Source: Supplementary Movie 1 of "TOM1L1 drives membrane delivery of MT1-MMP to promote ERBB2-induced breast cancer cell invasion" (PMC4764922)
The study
The authors change the level of TOM1L1, a trafficking adaptor protein, in ERBB2-positive cells and test what it does in cell invasion and in the handling of the matrix-degrading protease MT1-MMP.

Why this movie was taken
To follow MT1-MMP in live human BT-474 breast cancer cells plated on Oregon Green 488 gelatin. Four columns, left to right: control shRNA + GFP; TOM1L1 shRNA + GFP; TOM1L1 shRNA + GFP-TOM1L1; TOM1L1 shRNA + GFP-ΔGAT (TOM1L1 lacking its GAT domain). Top row: mCherry-MT1-MMP alone (white), side view (X/Z). Middle row: same view, MT1-MMP red; GFP or the GFP fusion green, as is the fluorescent gelatin under the cells. Bottom row: view from above (X/Y); the dashed line marks where the side view was taken. This row looks the same in the first and last frames. White arrowheads are the authors' marks. Confocal, one image every 1.5 s for about 1 min. Scale bar 10 µm.

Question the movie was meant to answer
Where is MT1-MMP in the cell, how does it move over time, and does this differ between the four conditions?

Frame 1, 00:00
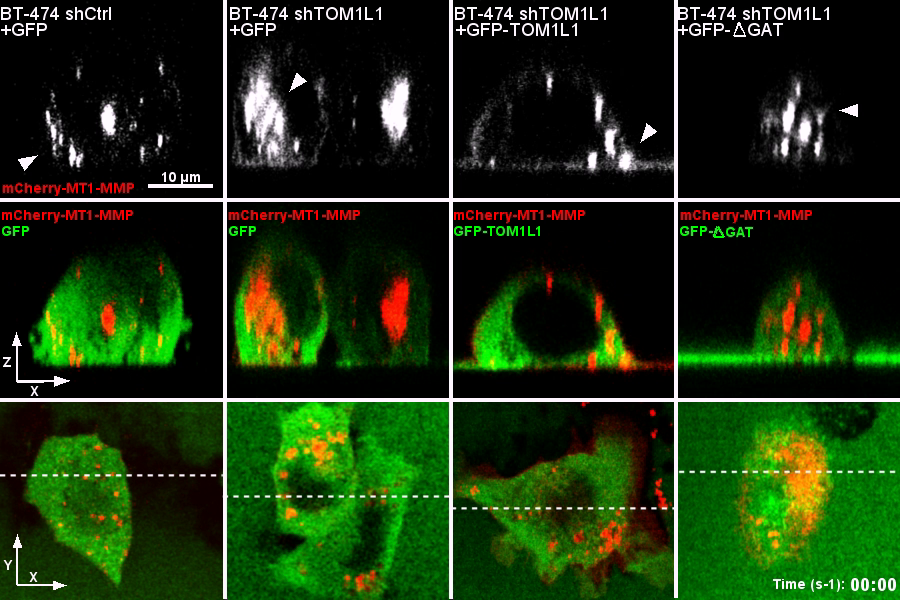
MT1-MMP is a membrane-anchored protease that cuts matrix only when exposed at the cell surface. In other carcinoma cells, surface levels are set by trafficking from late endosomal or lysosomal stores (PMC6015082). TOM1L1 is an endosomal sorting adaptor of the TOM1 family; in TOM1 itself the GAT domain binds ubiquitin and TOLLIP (PMC13386808). The experiment asks whether TOM1L1, through GAT, helps send MT1-MMP stores toward the gelatin.

At the start, every cell holds MT1-MMP in discrete compartments, probably endosomes or lysosomes; their vertical stretch is partly axial blur. The control cell spreads them through its height, with several close to the base. The depleted cell packs many into a tall cluster beside a GFP-poor region, probably the nucleus, and its neighbour has a large mass well above the substrate. With GFP-TOM1L1 restored, bright compartments descend one flank of the likely nucleus to the ventral surface. Some lie in adaptor-rich cytoplasm, but the basal one nearest the nucleus does not. Faint MT1-MMP outlines the dorsal surface as well as the base, suggesting a plasma membrane pool not confined to the matrix side. The ΔGAT cell keeps its compartments above a bright gelatin layer.

These starting positions hint at a delivery difference, but one cell section per condition cannot establish it, and movement remains untested.

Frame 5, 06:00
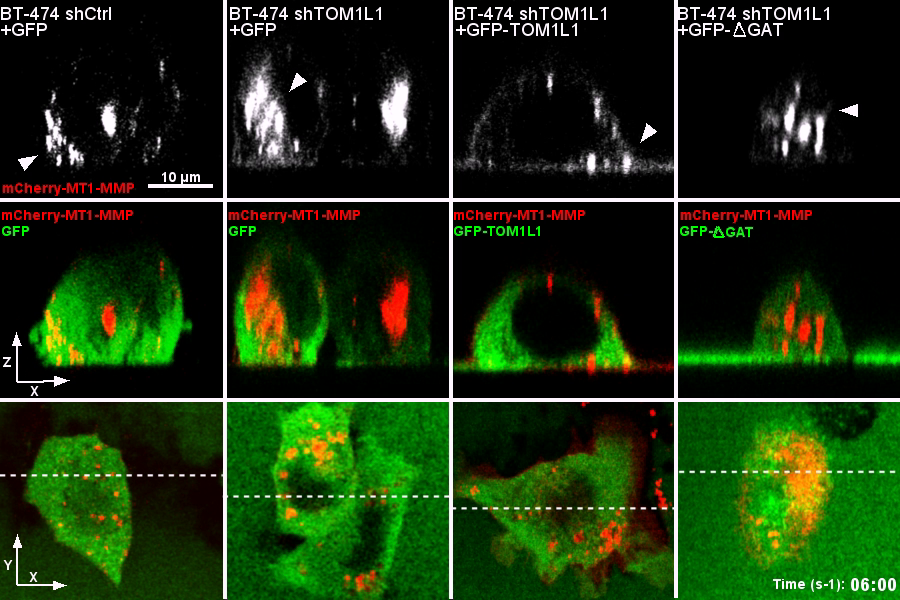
Over these 6 s, MT1-MMP compartments are most mobile in the two cells that have full-length TOM1L1. In the control, those near the flank and base rearrange from image to image, and the pair low on the opposite side fades. In the GFP-TOM1L1 cell, a large compartment lying in adaptor-rich cytoplasm just above the base persists until 4.5 s, then is almost gone by 6 s, while the two at the ventral surface stay put. GFP-TOM1L1 at that spot does not fall when the compartment goes, so their overlap need not mean the adaptor is concentrated on it. A faint spot appears between the two ventral compartments, but no continuous descent links it to the lost one. Motor transport along microtubules could probably carry a vesicle out of this thin section within 1.5 s; fusion with the ventral membrane is possible but not shown.

In the depleted cell, the tall cluster and the neighbour's mass stay in place with only minor internal shifts. ΔGAT compartments also keep their height, although one at the cell's flank brightens and lengthens vertically, so they are not frozen. This fits GAT-dependent mobility, but net delivery to the gelatin remains unproven.

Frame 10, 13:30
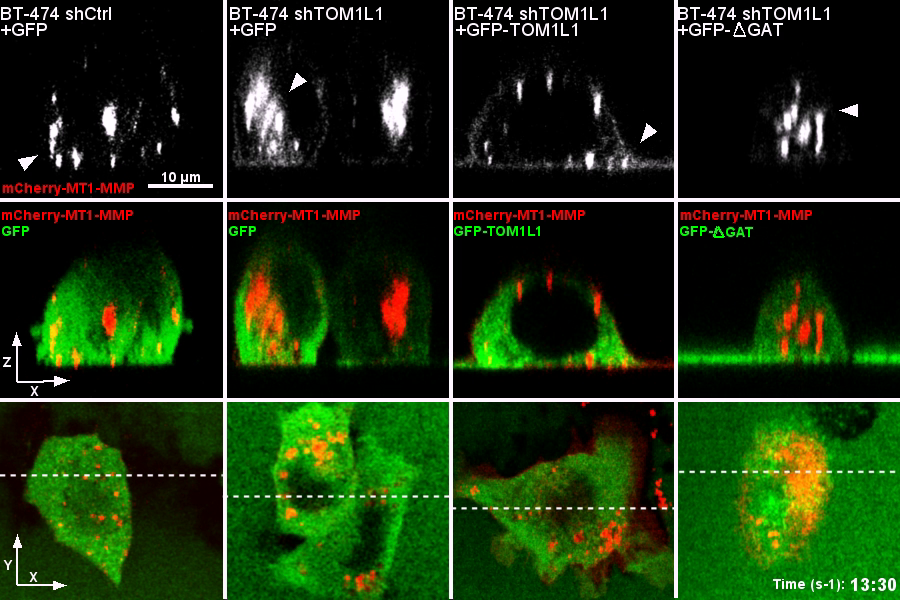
MT1-MMP compartments keep exchanging through the section only in the two cells with full-length TOM1L1, and the traffic is not purely downward. In the control, several small compartments appear along the base at 9 to 10.5 s and only some remain by 13.5 s, while a stretched signal on the far flank gives way to one compact spot at mid-height. The large central store barely moves, so mobility is selective. In the GFP-TOM1L1 cell, one ventral compartment fades while its neighbour persists, and a new one appears near the opposite base. Another arrives over the probable nucleus, away from the gelatin.

Such turnover fits microtubule motors moving vesicles in and out of this section; brief ventral visits could also be docking or fusion, unresolved at 1.5 s. The depleted cell's cluster and its neighbour's mass hold position, and ΔGAT compartments only shift locally at unchanged height. Stores lacking TOM1L1 or its GAT domain may therefore be poorly coupled to transport, though one cell each cannot prove it.

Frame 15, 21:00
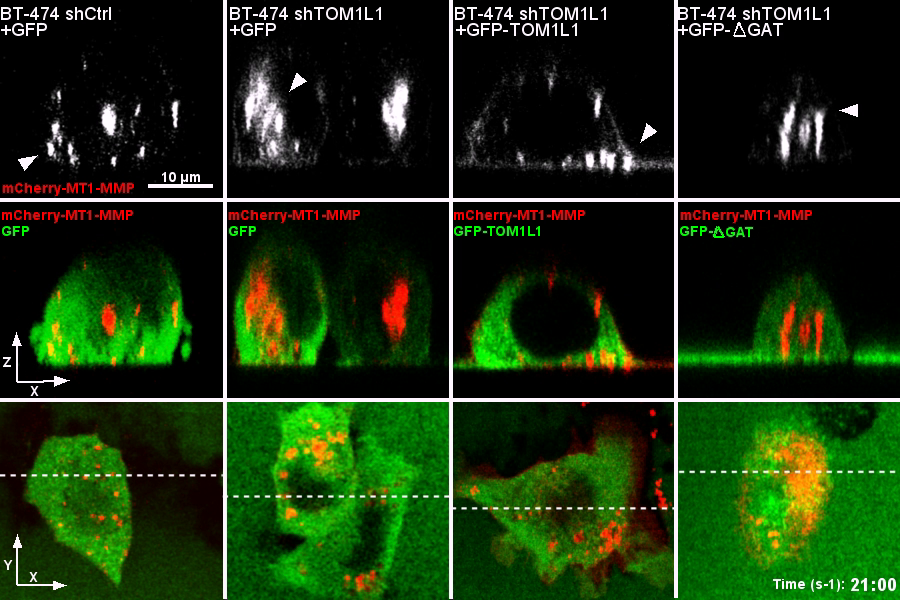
In the cell with restored GFP-TOM1L1, MT1-MMP compartments now gather at the ventral surface. One large compartment stays at the base beside the probable nucleus. At 15 s, as the compartment at the cell margin dims, another appears just inward of it, is bright by 16.5 s and settles about 1 µm further in. This is probably the marginal compartment sliding along the base, though arrival from outside the section would look similar. Signal returns at the margin by 19.5 s, and at 21 s a row of about four extends to it. Two compartments over the nucleus fade, but the one on its shoulder stays and none is seen descending. Lateral movement along the base therefore probably feeds this zone. Docking or tethering could hold the compartments that stay; fusion is not shown.

The control's small flank compartments keep reshuffling, briefly forming a tall chain at 16.5 s. One compartment below its central store holds its place at the base throughout, so ventral residence is not peculiar to the restored cell. The depleted cell's stores hold still. In the ΔGAT cell, separate compartments align or merge into one tall structure, but its lower end comes no nearer the gelatin. Losing GAT therefore seems to spare local movement while limiting ventral accumulation.

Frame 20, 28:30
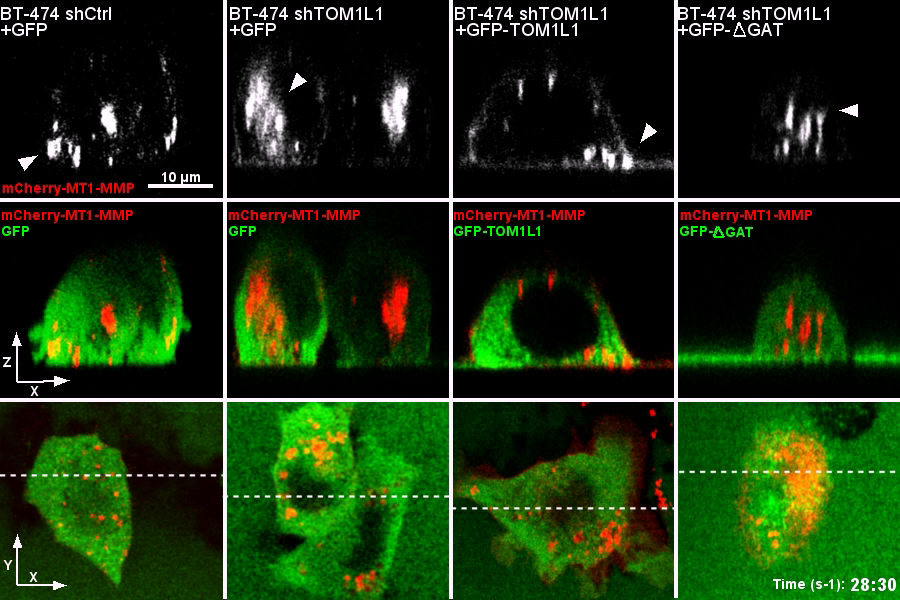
MT1-MMP in the control cell now makes the clearest directed move so far. On the far flank, a mid-height signal stretches downward at 22.5 s, its upper part follows, and by 25.5 s a compact compartment lies about 4 µm lower. Roughly 1 µm/s fits microtubule motor transport, although replacement by a neighbouring compartment cannot be excluded. It stops about 4 µm above the base. Near-flank compartments concentrate low as upper ones fade, and the basal compartment below the central store stays.

In the GFP-TOM1L1 cell, the ventral compartments prove to be a mix of anchored and exchanging ones. The one at the cell margin and its neighbour stay throughout, whereas those nearer the nucleus thin out, leaving only these two at 27 s; by 28.5 s the inner positions are filled again. Movement through the section explains this loss and return most simply, but fusion followed by new arrivals would look the same. The shoulder compartment vanishes after 25.5 s without a visible descent, while a second one appears above the nucleus.

The depleted cell's stores still hold position. The ΔGAT cell's tall structure separates into upper and lower compartments, favouring chance alignment over merging, with no basal build-up.

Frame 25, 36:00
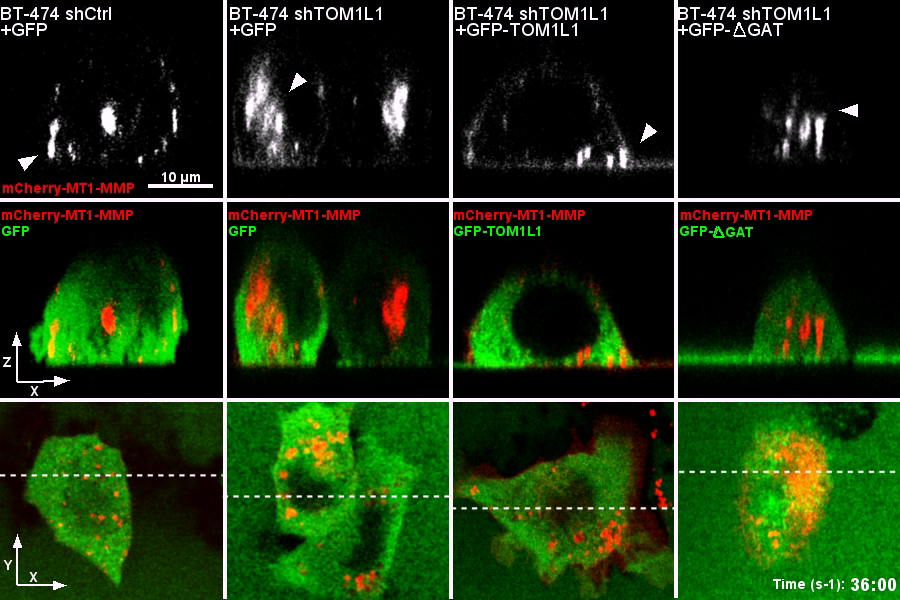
MT1-MMP at the control cell's base drops sharply in this interval. Between 31.5 and 33 s the near flank loses more than half of its basal signal, and the compartment that had held its place below the central store dims after creeping toward that flank. On the near flank, the remaining compartments align or join into one tall structure near the base; on the far flank, the low signal gives way to mid-height compartments. Exit from the section or fusion could explain the loss; the section cannot tell them apart.

The GFP-TOM1L1 cell keeps most of its bright MT1-MMP compartments near the ventral surface: those above the nucleus fade by 31.5 s, while a basal group stays throughout and resolves into two pairs, one beneath the nucleus's edge and one at the cell margin. A compartment appears just above the marginal pair at 33 s, dims, and is gone by 36 s; it may have joined a lower one or left the section. The group's persistence suggests tethering of some stores near the matrix, with exchange around them.

The depleted cell's stores remain static. In the ΔGAT cell, one compartment comes and goes at mid-height and a flank structure brightens and fills in, its lower end staying about 1 µm above the cell base. So GAT loss probably impairs ventral arrival or retention more than local motion.

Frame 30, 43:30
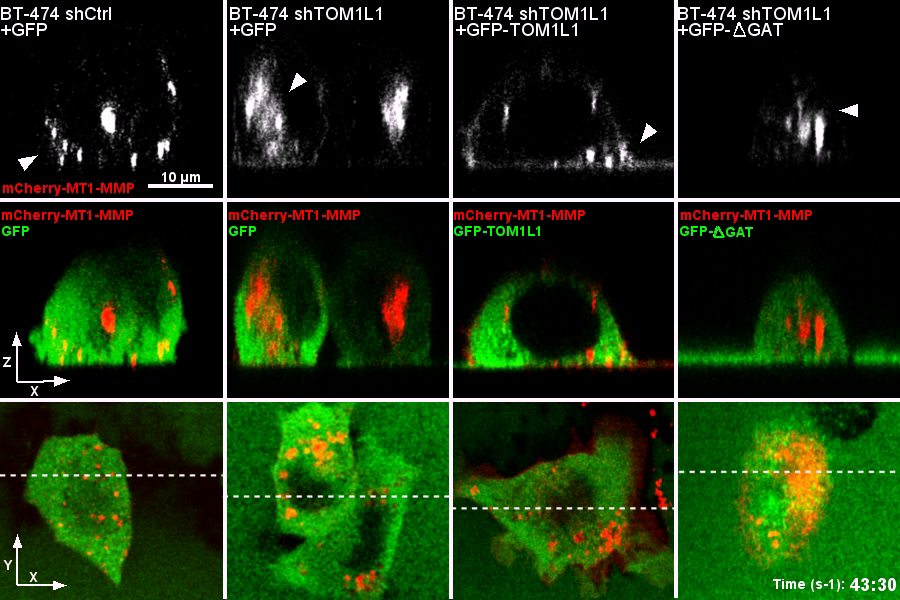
MT1-MMP compartments in the control cell reoccupy the ventral side, at different places from before. The near-flank tall structure shrinks and breaks up by 39 s, leaving that flank's base almost empty at 40.5 s, just as a pair appears low on the far flank and others dot the middle of the base. One of these, seen at 40.5 to 42 s, lies on the path of a faint compartment creeping along the base toward the near flank, so some arrivals probably move laterally. Basal signal recovers to only about half its early peak, so this is redistribution rather than a new gain. Another compartment returns high on the far flank, while the large central store stays put.

In the GFP-TOM1L1 cell, the basal group thins to about three main compartments but persists, while one compartment returns on each side of the nucleus. Exchange thus continues around a retained ventral pool.

The depleted cell's stores remain static. In the ΔGAT cell, small compartments fade, including the lowest one by 42 s, and a central one extends upward, so the little MT1-MMP near its base declines. Both full-length TOM1L1 conditions thus support ventral visits, though fusion and matrix cutting remain unseen.

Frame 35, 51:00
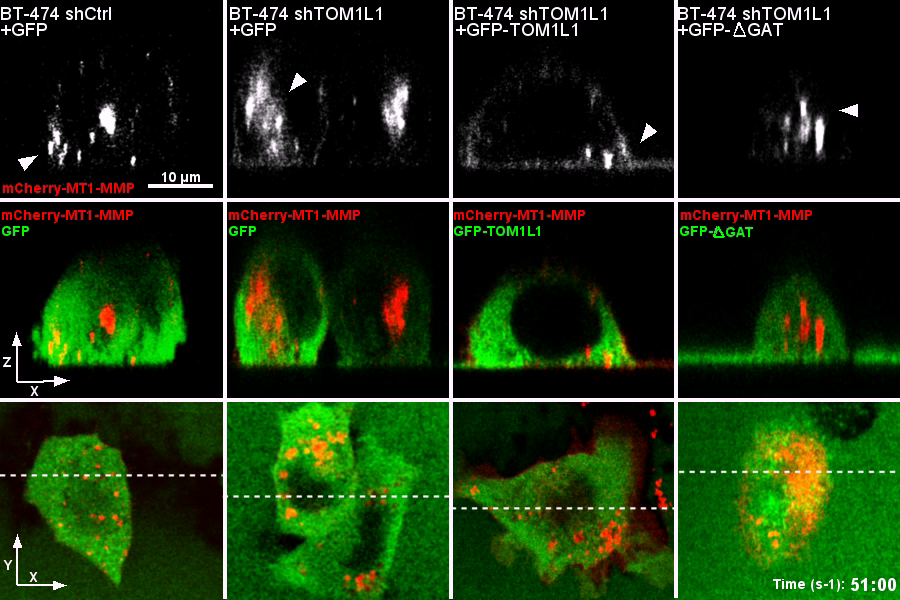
MT1-MMP compartments in the two cells with full-length TOM1L1 combine a retained low set with rapid exchange around it. In the control, the low far-flank pair is gone by 45 s, while one compartment at mid-base persists throughout. On the near flank, compartments gather at the base by 46.5 s, form a chain up the cell edge at 48 s, then break into a low cluster. The high far-flank compartment fades by 51 s, when a small one appears below the large, still stationary central store, toward the near flank; budding from it is possible, but arrival from outside this section is equally likely.

In the GFP-TOM1L1 cell, the compartments flanking the nucleus fade by 46.5 s while three low ones persist to 49.5 s; the marginal one dims at 51 s. Only the middle one lies within about 1 µm of the ventral membrane; the others ride roughly 2 to 3 µm above it, so they are held near the base without necessarily touching it. None visibly descends, so this supports selective retention, probably by tethering, rather than demonstrated delivery.

The depleted cell's stores hold position. The central ΔGAT structure stays extended upward, with local reshaping but no basal gain.

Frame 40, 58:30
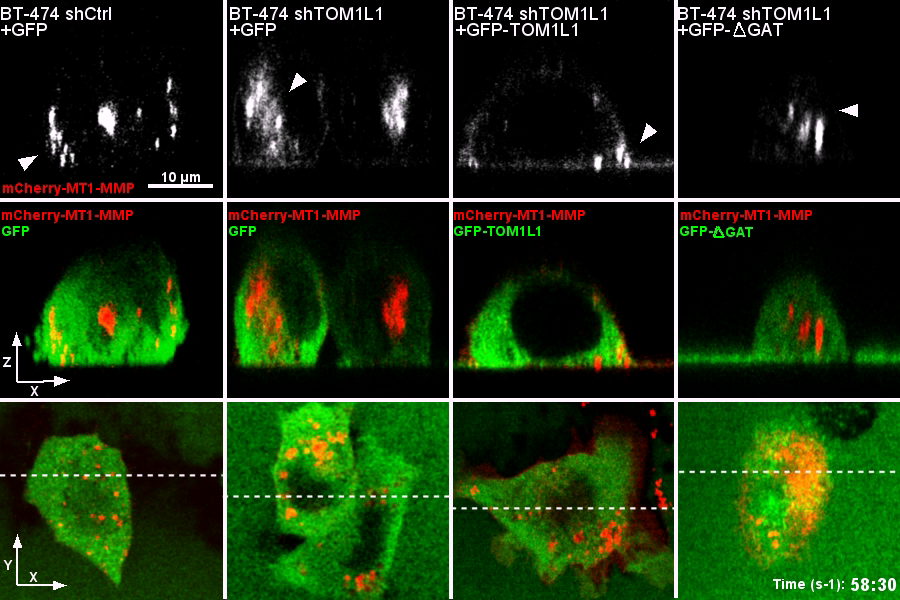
MT1-MMP compartments in the GFP-TOM1L1 cell return to the ventral membrane itself. At 52.5 s the marginal one is back at the gelatin interface, and at 54 s the two inner compartments that had ridden slightly higher are replaced by one lower, between their positions, which then stays to 58.5 s. A short slide onto the membrane or arrival from outside the section would look alike at 1.5 s. By 58.5 s the marginal site holds a pair again, and another compartment is back on the nuclear shoulder. Two small ones under the nucleus at 55.5 s are gone by 57 s. This supports local capture with ongoing exchange, though fusion remains unseen.

In the control, the mid-base compartment is gone by 54 s, and a chain builds up the far flank by 58.5 s while the central store stays fixed. The chain's members appear at several heights, so they reveal exchange but not a direction of travel.

The depleted cell's stores remain static. The central ΔGAT structure loses its upper extension by 54 s, leaving separate compartments above the gelatin. Over the minute, full-length TOM1L1 accompanies dynamic ventral visits, whereas ΔGAT permits local motion without basal build-up. One section per condition cannot establish cause, and matrix cutting was not followed over time.

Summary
In carcinoma cells, MT1-MMP is held in late endosomal or lysosomal stores (PMC6015082) and cuts matrix only once exposed at the surface. TOM1L1 is an endosomal sorting adaptor. In the control cell, small MT1-MMP compartments exchange along the flanks and base throughout: one stays at mid-base from 9 to 31.5 s, a far-flank signal moves about 4 µm down between 21 and 25.5 s, and basal signal drops at 33 s before partly recovering elsewhere by 42 s. A large central store stays put. In the depleted cell, a tall cluster and its neighbour's mass hold position from 0 to 58.5 s, only dimming, probably by bleaching. With GFP-TOM1L1 restored, compartments repeatedly occupy the ventral zone between the probable nucleus and the cell margin: about four by 21 s, two at 27 s, refilled at 28.5 s, riding slightly higher to 51 s, and back at the membrane from 54 s. The ΔGAT cell's compartments reshape, align and separate (21–28.5 s), but do not build up at the base. Microtubule motors, known to carry MT1-MMP in other cells (PMC9355896), and tethering probably explain this exchange and retention.

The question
Partly. Within about 2 µm of the base lie roughly 40–80% of the bright MT1-MMP signal with GFP-TOM1L1 and 20–55% in the control (central store excluded), but only about 6–10% in the main depleted cell and 4–12% with ΔGAT. Small compartments turn over in both full-length TOM1L1 conditions, stores are stable after depletion, and ΔGAT allows intermediate, local motion. The authors' tracks in a different cell type, 3T3-neu, agree: long runs with TOM1L1, shorter wandering with ΔGAT. So the conditions differ, consistent with a GAT requirement for ventral accumulation. However, the low ends of some depleted and ΔGAT stores lie within about 1 µm of the cell base. The one clear descent, in the control, stops about 4 µm above the base, and one section of one or two cells per condition cannot establish cause. The overlap of GFP-TOM1L1 with MT1-MMP does not show recruitment, since the adaptor looks diffuse there. Fusion, surface exposure at these sites and matrix cutting over time are not shown; the view from above is a single still.

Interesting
First, the control's large central store stays fixed while small compartments exchange around it. The cell may keep separate storage and mobile pools; I am confident of the difference in mobility, not of its meaning. In other cells MT1-MMP endosomes cluster around the centrosome through microtubule motors (PMC6015082), so a centrosomal store is a guess. Test with pericentrin, LAMP1 and RAB7 markers, plus photoactivation of the store.

Second, the GFP-TOM1L1 cell revisits nearly the same ventral zone from 0 to 58.5 s, and one compartment there stays for 25.5 s. These may be capture sites, perhaps at invadopodia or adhesions; recurrence is fairly clear, identity is a guess. Residence alone does not separate docking from fusion: in the study's pH-sensitive MT1-MMP movie of SKBR3 cells, some bright, probably surface-connected spots also stay in place for over half a minute, with or without added TOM1L1. Test in these BT-474 cells with pH-sensitive MT1-MMP under TIRF alongside cortactin, TKS5 and paxillin.

Third, a faint MT1-MMP rim extends beyond most of the GFP-TOM1L1 signal in the view from above, and thin MT1-MMP lines follow both the base and the dorsal outline in side view. The outline favours a plasma membrane pool, with little adaptor in thin lamellae, though material left on the gelatin could add to the basal line; I am moderately sure. Gelatin fluorescence nearly disappears in a strip beside this rim, which may be earlier digestion or mechanical removal. Test with a membrane dye, surface-only MT1-MMP antibody and a protease inhibitor.

